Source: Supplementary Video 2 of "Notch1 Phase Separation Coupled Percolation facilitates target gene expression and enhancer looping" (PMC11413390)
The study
The authors use a light-controlled construct, OptoNotch, to release the Notch1 intracellular domain (N1ICD) from the plasma membrane of living human HEK293 cells with blue light, and study how N1ICD behaves in the nucleus and what it does to target genes.

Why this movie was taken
It is part of the biophysical description of the bright N1ICD spots in the nucleus, by fluorescence recovery after photobleaching (FRAP). Cells express full-length OptoNotch and have been light-activated. The single channel, in grey, is N1ICD tagged with mEmerald green fluorescent protein. One panel, spinning disc confocal, 37 °C. The yellow circle marks the area bleached by the laser; the paper's stills include a time 15 s before the bleach. Bleached areas were measured about every 2 s, over about 5 min. A clock is printed at top left; its unit is not given. Scale bar 10 µm. The last frame is black apart from the circle; the paper does not explain this.

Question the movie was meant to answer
What happens to the N1ICD signal inside the circle after the bleach, how fast, and how does it compare with the spots outside?

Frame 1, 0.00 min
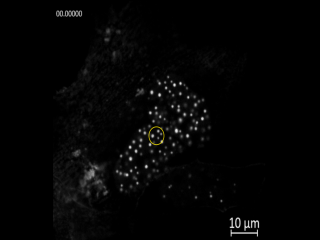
In this HEK293 cell, light-released N1ICD has entered the nucleus and concentrated into roughly a hundred compact spots, most about a micrometre or less across by the scale bar. Notch1 is normally a membrane receptor: ligand binding leads to proteolysis that frees N1ICD, which enters the nucleus and joins the DNA-binding protein CSL (RBPJ) and Mastermind to switch on target genes. OptoNotch replaces the ligand step with blue light.

The spots are mostly round and crowd a large, indented region that I take to be the nucleus, with little mEmerald signal between them, so much of the visible nuclear N1ICD is in the spots. Weaker patches and a fine texture outside it are probably OptoNotch in secretory and other membranes, including a Golgi-like cluster. A neighbouring cell has only a few dim spots, perhaps from lower expression or less release.

The circle holds about five spots that are still bright, so this is the state before the bleach. Bleaching will destroy their fluorescence without removing the protein, so any return must come from unbleached N1ICD moving in. Fast return would indicate continual exchange; little return would suggest stable binding or a solid-like assembly. Round shape alone cannot distinguish a liquid-like condensate from a bound cluster.

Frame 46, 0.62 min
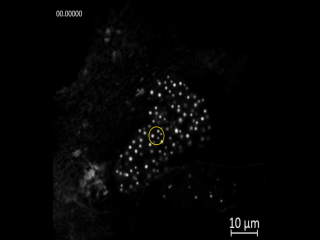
The N1ICD spots have not been bleached yet, and the nucleus shows no change. The printed clock still reads zero and every spot keeps the same position and brightness, inside the circle and out, so this is almost certainly one pre-bleach image held on screen while the marker circle blinks off and on. Little or no time has passed for the cell, so the stillness says nothing about whether the spots are anchored or whether N1ICD moves in and out of them.

Even in a real recording, a spot of constant brightness could be exchanging its molecules rapidly, as long as arrivals balance departures. The bleach is meant to expose that hidden turnover by making the N1ICD already in the circled spots dark. This image therefore serves as the baseline: about five bright spots in the target area, and many similar ones elsewhere in the nucleus for comparison.

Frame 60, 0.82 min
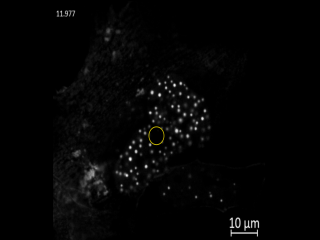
The laser has now destroyed the mEmerald fluorescence of N1ICD inside the circle, and no recovery is visible yet. The five spots fully inside have vanished together, and the one on the edge keeps only about a fifth of its signal, while spots just outside keep their positions and stay bright. Such a bounded, simultaneous loss points to bleaching rather than the spots dispersing. The N1ICD assemblies are probably still there but dark, although this single channel cannot prove it.

The clock has jumped from zero to 11.977, probably seconds, so the bleach falls somewhere in that gap. If this image came right after it, even rapidly exchanging spots would have had little time to refill, so the darkness does not yet indicate stable binding. Several of the nearest spots, within about 2 µm of the circle, dim by some 10–25%, while distant ones do not. Stray bleaching light is the likelier cause, although some trading of N1ICD with the bleached area could add to it.

In the neighbouring cell, a touching pair of spots now appears as one round spot of similar total signal, which could be fusion or simply overlap in depth.

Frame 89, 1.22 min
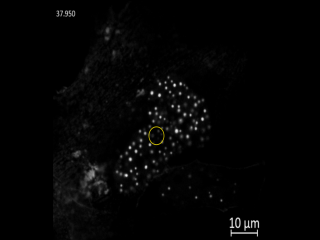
Unbleached N1ICD is now entering the circle and collecting in discrete spots, so part of the N1ICD in this nucleus is mobile. Faint hints appear within a few seconds on the clock, and by 37.950, about 26 s after the first dark image, about a quarter of the lost signal is back and all five inner spots are detectable, some only faintly. They brighten gradually in place, and no bright neighbour is seen crossing the boundary, which favours molecules arriving through the nucleoplasm over whole spots migrating in. Return as points rather than an even haze supports the earlier guess that the assemblies survived the bleach, dark but still able to take up N1ICD.

Recovery is steady but far from complete: these spots remain much dimmer than those outside, which hold steady. A freely diffusing protein would usually refill an area this size within seconds, so retention in the spots, or a scarce soluble pool, probably sets the pace. Some mEmerald recovering from a reversible dark state could also contribute.

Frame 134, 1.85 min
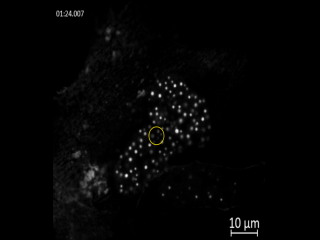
The bleached spots keep taking up unbleached N1ICD, but at a falling rate. The clock's rollover to 01:24 confirms that it counts seconds, so about 72 s have passed since the first dark image. The same spots in the circle have brightened gradually in place to a little over a third of the lost signal, up from a quarter. A substantial minority of N1ICD has therefore exchanged, while most of the bleached protein has probably not yet left. Binding to CSL and Mastermind on chromatin, or a dense network of weak contacts within each spot, could hold it that long.

Spots elsewhere in the nucleus keep their brightness, so general imaging bleach is not what keeps the circled ones dim. Imaging light might also release fresh N1ICD that feeds the recovery.

In the lobe beside the Golgi-like cluster, two touching spots draw together and become one brighter, round spot, with their summed signal roughly conserved. This looks like fusion, as reported for N1ICD spots in 293T cells (PMC13674738), which would mean their material can flow; overlap in depth is not excluded in one plane. Most other spots hold their arrangement, which fits anchoring to chromatin or a crowded nucleoplasm.

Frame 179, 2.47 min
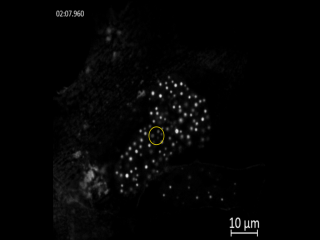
N1ICD exchange in the bleached spots is slowing but has not stopped. By 02:07.960, about 116 s after the first dark image, the circled spots have regained a little over two-fifths of the lost signal, up from just over a third 44 s earlier. The rise is gradual and larger than the flicker between images, although too gentle to catch easily by eye. The quick early return is therefore giving way to a slower phase, as expected if some N1ICD is loosely held and some leaves only over minutes; a differing supply of soluble N1ICD could also shape the curve.

Loss of fluorescent N1ICD to the bleach is unlikely to explain the incomplete return. Only about six of roughly a hundred spots were bleached, so complete mixing should have restored most of their brightness, and spots outside remain bright.

Most spots across the nucleus shift by only a few tenths of a micrometre and keep their neighbours. The newly merged spot near the Golgi-like cluster stays single and round, which strengthens the fusion reading, and no other pair clearly joins in this interval. Chromatin or a crowded nucleoplasm probably limits how often spots meet.

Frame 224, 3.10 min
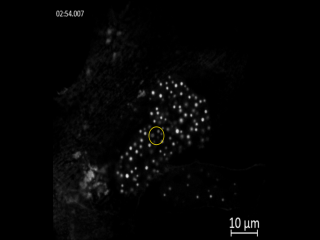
N1ICD is still exchanging into the bleached spots, slowly. About 162 s after the first dark image they have regained about half of the lost signal, up from a little over two-fifths, while keeping their places. The slow phase is therefore real, and roughly half of the bleached N1ICD has been replaced within three minutes; the other half appears to stay longer.

Binding to CSL could account for some of this. Single human RBPJ molecules stayed on specific sites for about four minutes in HeLa cells without Notch activation (PMC11787368), whereas fly CSL stayed only about 10–15 s at an active target locus (PMC5855320). Many weak contacts, repeated rebinding within a spot or a gel-like interior remain possible; this is a guess.

Bright and dim spots still sit side by side, without a further clear fusion and without obvious growth of one at another's expense. In the neighbouring cell, one spot shifts by about 0.8 µm and others by less, in different directions, so spots there are not rigidly fixed.

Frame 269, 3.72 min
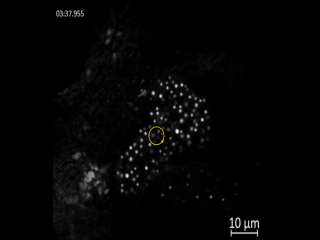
N1ICD exchange in the bleached spots is now levelling off. About 206 s after the first dark image the same spots are in place with about half of their lost signal, only one or two hundredths more than 44 s earlier. About half of the bleached N1ICD has thus been replaced, and the remaining half probably stays put for more than three minutes.

One caution applies to the gel-like state I suggested: whole spots were bleached, so recovery reports exchange with the nucleoplasm, not mixing inside a spot. A spot could be fluid inside yet trade slowly with a scarce soluble pool; bleaching half of one would test that.

No new spot appears in the bleached area, and its close neighbours neither fuse nor dim as a group, so the return is not visibly drawn from one adjacent spot. In the neighbouring cell, one spot shifts by about 0.7 µm while several others hardly move, and a small dim one fades beside a bright spot, perhaps leaving the focal plane. Confinement there seems to vary from spot to spot.

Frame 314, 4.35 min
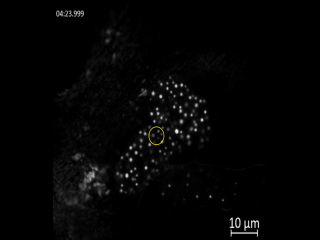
N1ICD in the bleached spots shows no clear further net exchange. About 252 s after the first dark image the same spots stay in place with about half of the lost signal restored, unchanged over the last 45 s. The slow rise has therefore reached a near-plateau, and the half that has not been replaced has probably stayed for over four minutes. If a further, slower exchange exists, it would take many minutes to refill a spot.

One further caution is that the bleaching light itself can damage or cross-link proteins, which could make the circled spots less exchangeable than untouched ones; this movie has no test for that.

In the far lobe of the nucleus, several spots shift together by about 0.3 µm, which looks more like slight movement of the nucleus or chromatin than independent diffusion. The brightest spot there and its small neighbour stay separate, while a dim spot and a brighter one come to touch without rounding into one. In the neighbouring cell, two spots move about 0.5 and 0.7 µm while others barely do, supporting uneven confinement.

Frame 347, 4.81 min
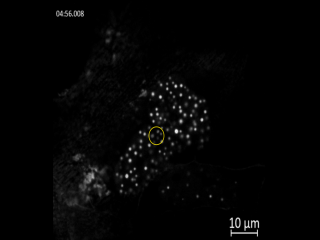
N1ICD in the bleached spots remains near its plateau, with about half of the lost signal restored. About 284 s after the first dark image the circled spots are still in place and dimmer than before the bleach, while spots outside stay bright. Half of the total rise had come within about 40 s, and the rest over the next two to three minutes. This suggests that about half of the N1ICD exchanges on a scale of tens of seconds to a few minutes, and that the rest is held for nearly five minutes or longer. It argues against spots that exchange completely and freely with a plentiful soluble pool, but does not establish whether their interiors are liquid or gel-like.

Many spots in the nucleus shift together by 0.2–0.5 µm and keep their arrangement, again suggesting movement of the nucleus or its chromatin. In the far lobe, the touching pair becomes one elongated shape that has not rounded up, so whether it is fusing stays open. In the neighbouring cell, two spots each move about 0.7 µm and draw closer without merging, while others barely move.

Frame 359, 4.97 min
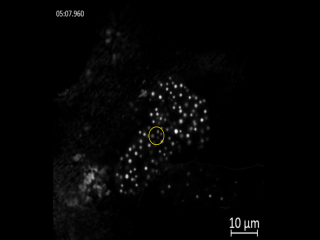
N1ICD in the bleached spots shows no further visible net exchange over these last 12 s. About 296 s after the first dark image, the circled spots are still in place with about half of the lost signal, ranging from roughly 40% to 65% between spots, while the spots outside remain bright. The near-plateau therefore holds to almost five minutes. The interval is too short to reveal a much slower phase of exchange, and it leaves the main reading as it was: about half of the N1ICD has exchanged, and about half is probably retained.

In the main nucleus, the spots keep their arrangement, most shifting by about 0.2 µm or less, and the elongated pair in the far lobe has still not rounded up. In the neighbouring cell, two nearby spots move apart by roughly 0.7 µm while others shift by only about 0.2–0.4 µm. Those two spots are therefore not tethered rigidly to each other. Local chromatin movement or loose confinement could explain this, and the movie cannot say which.

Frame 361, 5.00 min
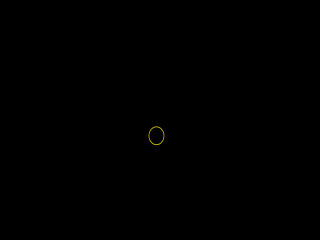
N1ICD cannot be followed any further, because this last image carries no information about the cell. The spots, the Golgi-like signal, the neighbouring cell and the printed clock all vanish together, leaving only the circle. N1ICD dissolving or a second bleach would not erase the clock, so this is probably an empty frame at the end of the file.

The reading therefore rests on the image at 05:07.960. The circled spots regained about half of their lost N1ICD signal, half of that rise within about 40 s and nearly all of it within three to three and a half minutes, while spots outside remained bright. About half of the N1ICD thus appears to exchange with the nucleoplasm, and the rest is probably held for about five minutes or longer. Multiple weak contacts, long CSL binding, rebinding within a spot or a gel-like interior could each explain the retained half, while one likely fusion suggests that some spots can flow. Replicate recovery curves and a half-spot bleach would help separate these, and this movie does not show whether the spots are activating target genes.

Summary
Blue light releases N1ICD from OptoNotch in these HEK293 cells, and in the nucleus it concentrates into roughly a hundred compact spots, with little visible signal between them. Before the bleach (clock 0), about five bright spots lie in the circle and one on its edge. By 11.977 s the inner ones are dark, while spots outside stay bright, apart from slight dimming of some of the nearest. Unbleached N1ICD then returns at the old positions, probably through the nucleoplasm into assemblies that survived the bleach. About a quarter of the lost signal is back by 37.950 s, a little over a third by 1:24, and about half by 2:54, after which it levels off and stays near half to 5:08. About half of the N1ICD therefore exchanges within minutes, and the rest is held longer, perhaps by many weak contacts, long CSL binding, rebinding or a gel-like interior. Most spots in this nucleus shift little and keep their arrangement, but one touching pair near the Golgi-like cluster becomes a single round spot by 1:24, probably by fusion. The last frame is black and carries no biological information.

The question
After the bleach, N1ICD signal returns to the circled spots gradually and incompletely, to about half of what was lost (roughly 40–65% between spots). Half of that rise takes about 40 s from the first dark image; a single time constant would be about 65 s, but a faster phase of about 15 s plus a slower one of about 100 s fits better. Spots outside stay within a few per cent of their starting signal on average, so general imaging bleach does not explain the difference. The movie therefore answers what returns and how fast for this one nucleus. The numbers assume that display brightness is proportional to fluorescence, and the exact moment of the bleach is not shown. It does not show whether the spots are liquid or gel-like inside.

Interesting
1. Signal returns at the original positions, with no new spot in the circle. N1ICD may join lasting sites, such as chromatin or a partner-protein scaffold. I am fairly sure of the positions, but not of the scaffold. Test: label CSL, Mastermind or a target locus, and repeat FRAP with a CSL-binding mutant.

2. One touching pair draws together and becomes one brighter, round spot with its summed signal roughly conserved, and it stays single to the end; a second pair, in the far lobe, becomes elongated without rounding up. Most other spots stay apart for five minutes. Spots may thus be able to fuse, while chromatin or viscosity keeps most from doing so. I am moderately sure of the first merger, because overlap in depth is possible in one plane. Test: track spots with labelled chromatin in 3D, and bleach half of large spots.

3. The neighbouring cell has far fewer, dimmer spots. Some move up to about 0.8 µm between the compared images, and one touching pair is a single spot by 11.977 s. Spot number may depend on N1ICD dose, and crowding may limit movement. I have low confidence, because this is one cell and depth could mimic fusion. Test: vary light dose and measure N1ICD level, spot number and mobility in z-stacks.

